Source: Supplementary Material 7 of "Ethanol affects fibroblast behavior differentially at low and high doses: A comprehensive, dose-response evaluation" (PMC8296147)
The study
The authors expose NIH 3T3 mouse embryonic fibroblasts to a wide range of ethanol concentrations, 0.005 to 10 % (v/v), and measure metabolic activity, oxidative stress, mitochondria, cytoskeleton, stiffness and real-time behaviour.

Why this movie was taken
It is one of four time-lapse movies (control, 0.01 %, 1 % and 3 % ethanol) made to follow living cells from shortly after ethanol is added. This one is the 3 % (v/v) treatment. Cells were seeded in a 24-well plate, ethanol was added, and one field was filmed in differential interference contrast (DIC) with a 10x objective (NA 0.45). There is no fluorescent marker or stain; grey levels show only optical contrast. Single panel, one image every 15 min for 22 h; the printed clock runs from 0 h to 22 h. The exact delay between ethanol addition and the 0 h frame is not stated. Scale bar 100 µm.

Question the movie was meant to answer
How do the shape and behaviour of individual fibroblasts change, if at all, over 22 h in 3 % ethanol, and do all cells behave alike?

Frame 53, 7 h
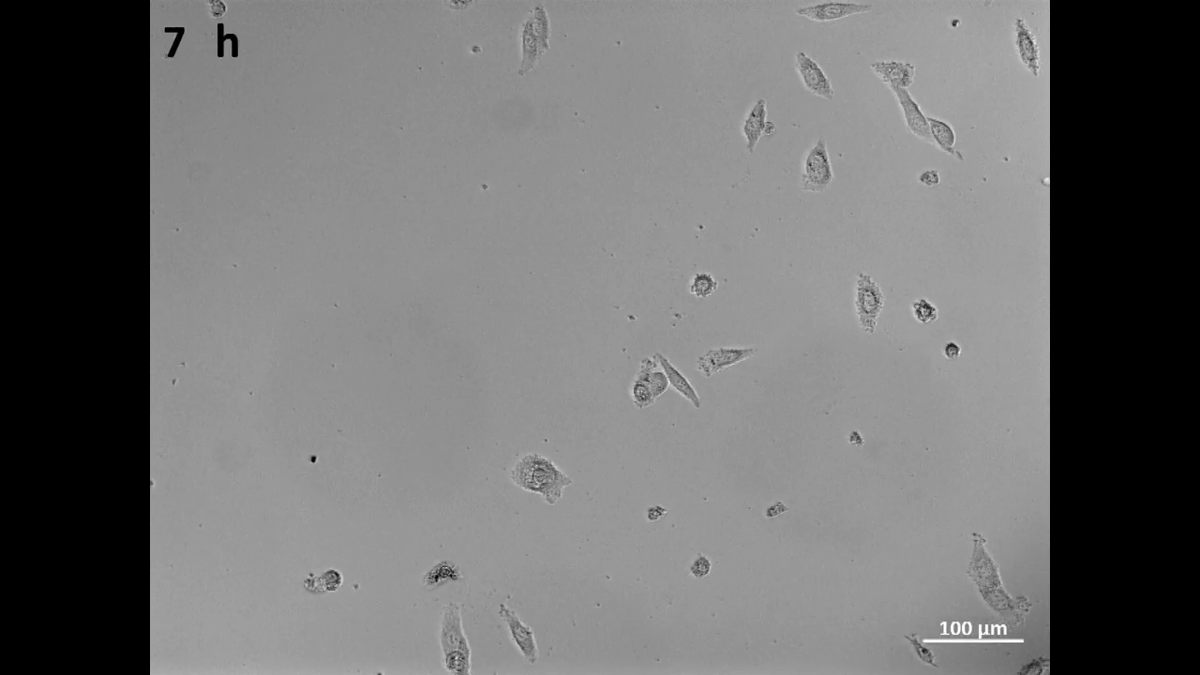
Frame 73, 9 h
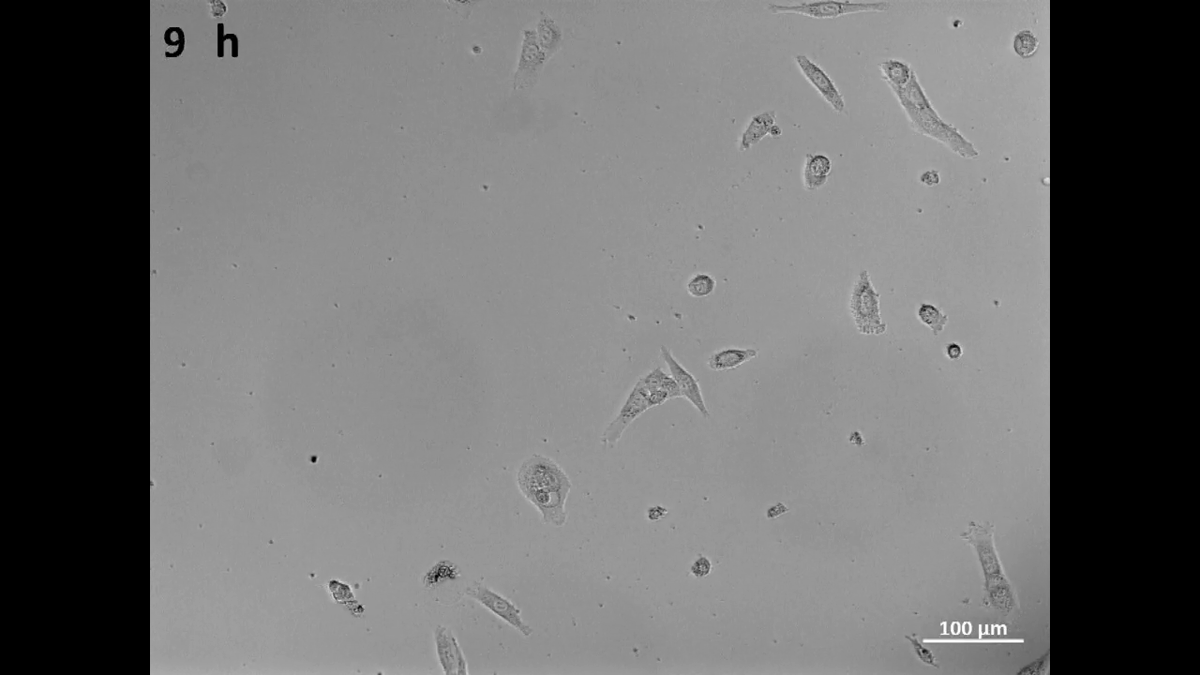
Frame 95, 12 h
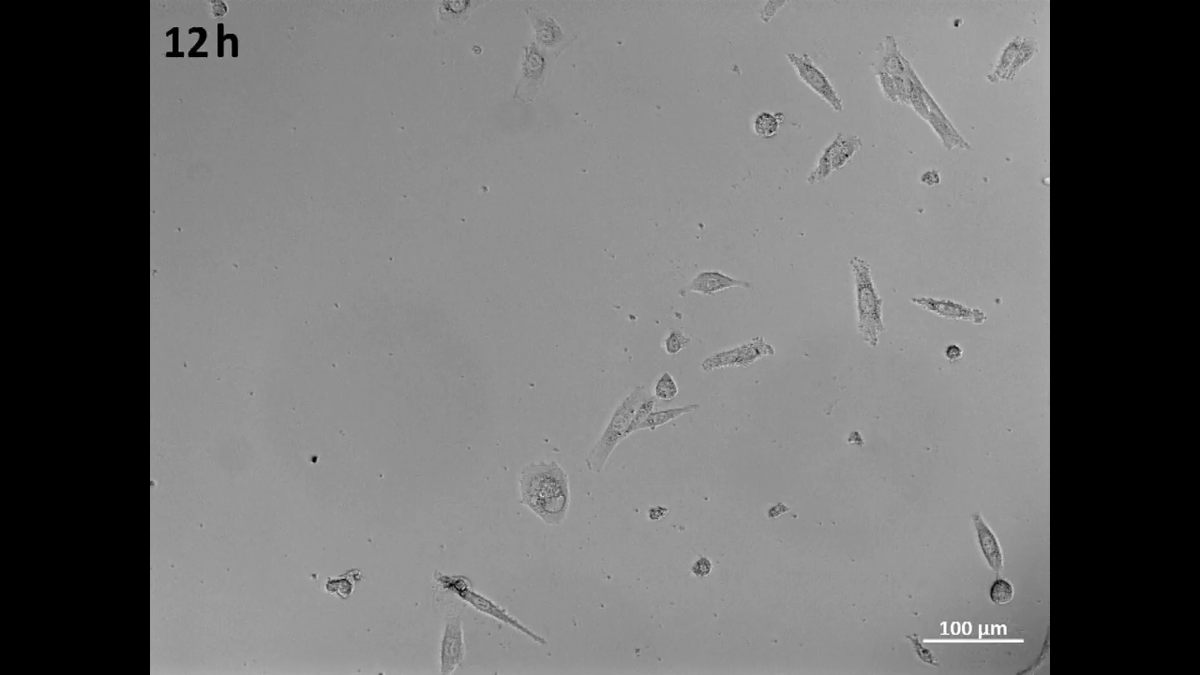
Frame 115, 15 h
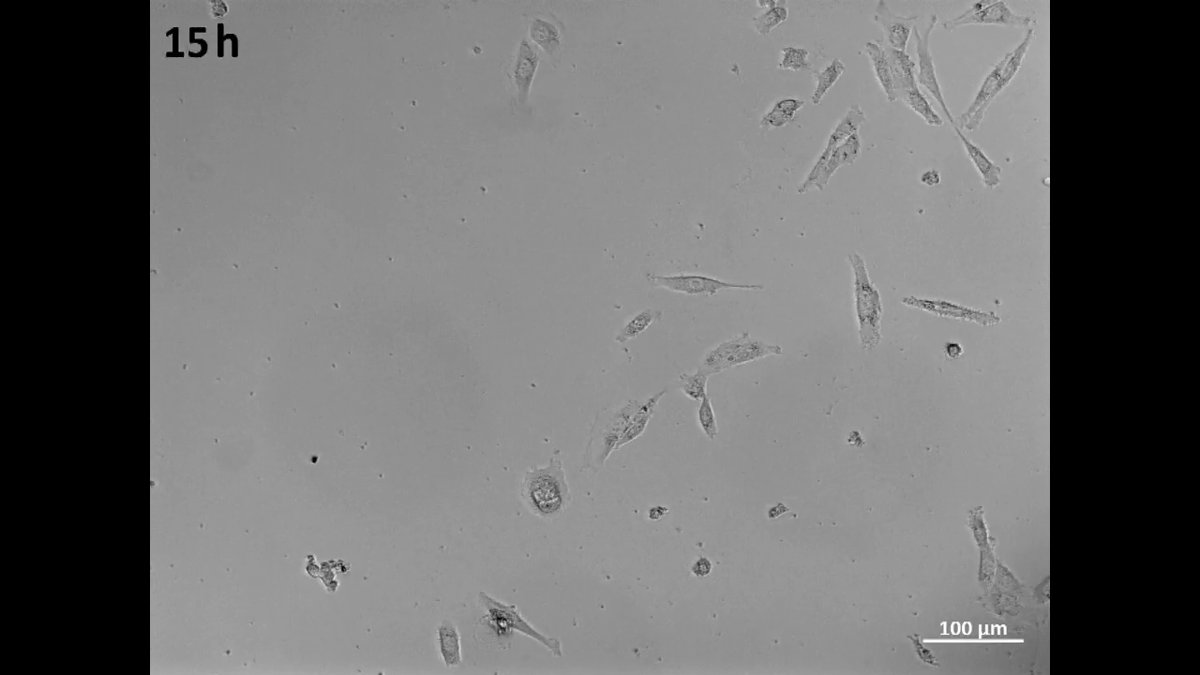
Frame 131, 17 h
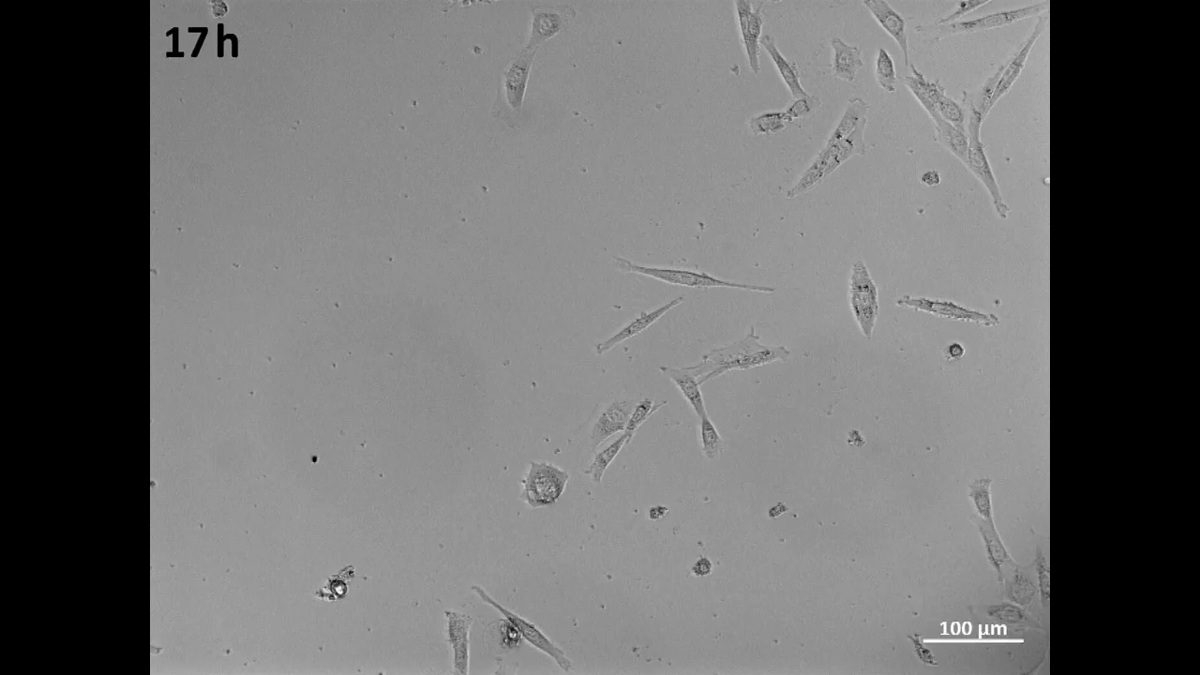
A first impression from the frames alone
Long lag, then divisions bunch into about 5 h under 3 % ethanol. Frames show no clear division for about 8 h, then about eight between roughly 8 and 13 h in separate groups, including cells that never touch. The cells had only just lost their knobbly margins and spread. Established knowledge: adhesion and spreading help license cell-cycle progression, and ethanol evaporates from open wells. Inference: cells were held before mitosis and released together, by adaptation, by falling ethanol, or by late attachment after seeding. This would be a reversible delay rather than toxicity. The sample is small and clustering by chance is possible.

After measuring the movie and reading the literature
Cell division pauses, then resumes, in strong alcohol
In the single 3 % ethanol movie, none of about 22 viable mouse fibroblasts was clearly seen to divide for nearly 8 hours and then 9 divisions followed within about 5 hours, whereas cells in all three other movies divided earlier.

What cannot be tested comes first. There is one 3 % movie, no documented seeding time, no ethanol measurement and no cell-cycle marker. Cause, mechanism and generality therefore remain inference.

What is seen is a lag. The images are evenly spaced with no splice. Among about 22 viable cells no clear division occurs before 7.75 h. Of 13 clear divisions, 9 fall between 7.75 and 13 h, in separate groups and in isolated cells, and 4 come later. One top-edge mass resolves into two bodies at 4-6 h without rounding and could be a missed early division.

All three other movies divide earlier: the control at least nine times before eight hours, 0.01 % two or three times, 1 % four times. Some of the first events were probably already in mitosis at the start, but at least three at 1 % and about six in control were not. The 1 % cleavage also shows that division of a rounded cell is visible by this method. A simple seeding lag is thus less likely, though not excluded.

No early division has a probability of 0.003 to 0.04 under assumed cycle lengths; the clustering has one of 0.02 to 0.03 with a window chosen afterwards. The lag is the firmer part. Whether the other movies lack a burst was not tested.

The source paper explains much of the timing. Figure 5 gives mean shape recovery at 3 % as 7.9 h in 305 scored cells, against 4 h at 1 %. The first mitosis coincides with that mean. Figure 4 shows stills only, and Figure 2b has no 3 % bar. Division times do not appear in the text, figures or supplements that I read.

A reversible stress delay is the best reading, at about 60 %. Several measurements go against tying it to shape: at least 3 of 13 dividing cells were still knobbly, smooth ribbon cells waited about four hours, and a 1 % cell divided before that group's mean recovery. The reader's proposal that the cells had just spread is therefore only partly right, and the delay coexists with the 25 % death the paper reports. Adaptation and evaporation cannot be separated.

Related delays are known: ethanol metabolism arrests hepatic cells at G2/M, and osmotic stress delays cycling reversibly. My seven searches found no report of this lag in fibroblasts. What is new is small: division times in one field. The next test is scoring many 3 % fields with matched seeding, sealed wells and a cycle reporter.

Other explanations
1. Late attachment or post-trypsin lag after seeding (about 15 %). For: 3 % cells are rounder at 0 h; the seeding-to-treatment delay is not stated. Against: 3 of 3 other movies show earlier divisions, and ethanol was added to cells already grown in the plate. Same plate and same seeding time are not documented.
2. Chance in one small field (about 15 %). For: 13 events, about 22 cells, hand scored, burst P 0.02-0.03 with window chosen afterwards. Against: P(no division before 7.75 h) 0.003-0.04.
3. Missed mitoses in shrunken cells (about 10 %). For: the unresolved top-edge mass. Against: no other new pairs at 30-min steps; cleavage of a rounded cell is visible in the 1 % movie.
4. Evaporation of ethanol as the release trigger: a sub-mechanism, cannot be separated from adaptation. Rapid loss from wells is documented in PMC10655227; nothing was measured here.
5. Splice or missing frames: excluded.

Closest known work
Nearest: PMC8296147 (source, opened): the same movie, the same roughly 8-h delay, measured as shape recovery. Left as new: division times in 1 field.
PMC4919912 (opened at passages): 25 mM ethanol for 3 days gives G2/M arrest with p21 and inactive Cdc2 in ethanol-metabolising HepG2 cells; non-metabolising cells showed no effect on accumulation. Same: ethanol reduces entry to mitosis. Differs: cell type, about 20-fold lower dose, days, no release in the passages read. Its metabolism-dependence speaks against simply transferring that mechanism to fibroblasts (whose ethanol metabolism was not examined here).
PMC8242012 (opened at passages): hyperosmotic stress delays or arrests cycling in FUCCI2 cells, reversible for mild stress after medium change. Differs: stressor, duration, longer G1 in the arrested cells.
PMC10655227 (opened at passages): rapid ethanol loss from culture wells.
PMC4717586 (search opening only): ethanol cytostasis of cortical progenitors at 86 mM.
PMC3535415 (search opening only): spreading and cytoskeleton in G1 progression.

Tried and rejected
Splice or missing frames: rejected. General post-seeding lag: not supported by 3 of 3 other movies, but not excluded because seeding times are unknown. Top-edge mass as an early division: no rounding or cleavage seen at 15-min steps, not fully excluded. Strict 'spread first, then divide': contradicted by at least 3 of 13 cells. Later divisions in control and 0.01 % were viewed only hourly and not counted, so the burst has no control.

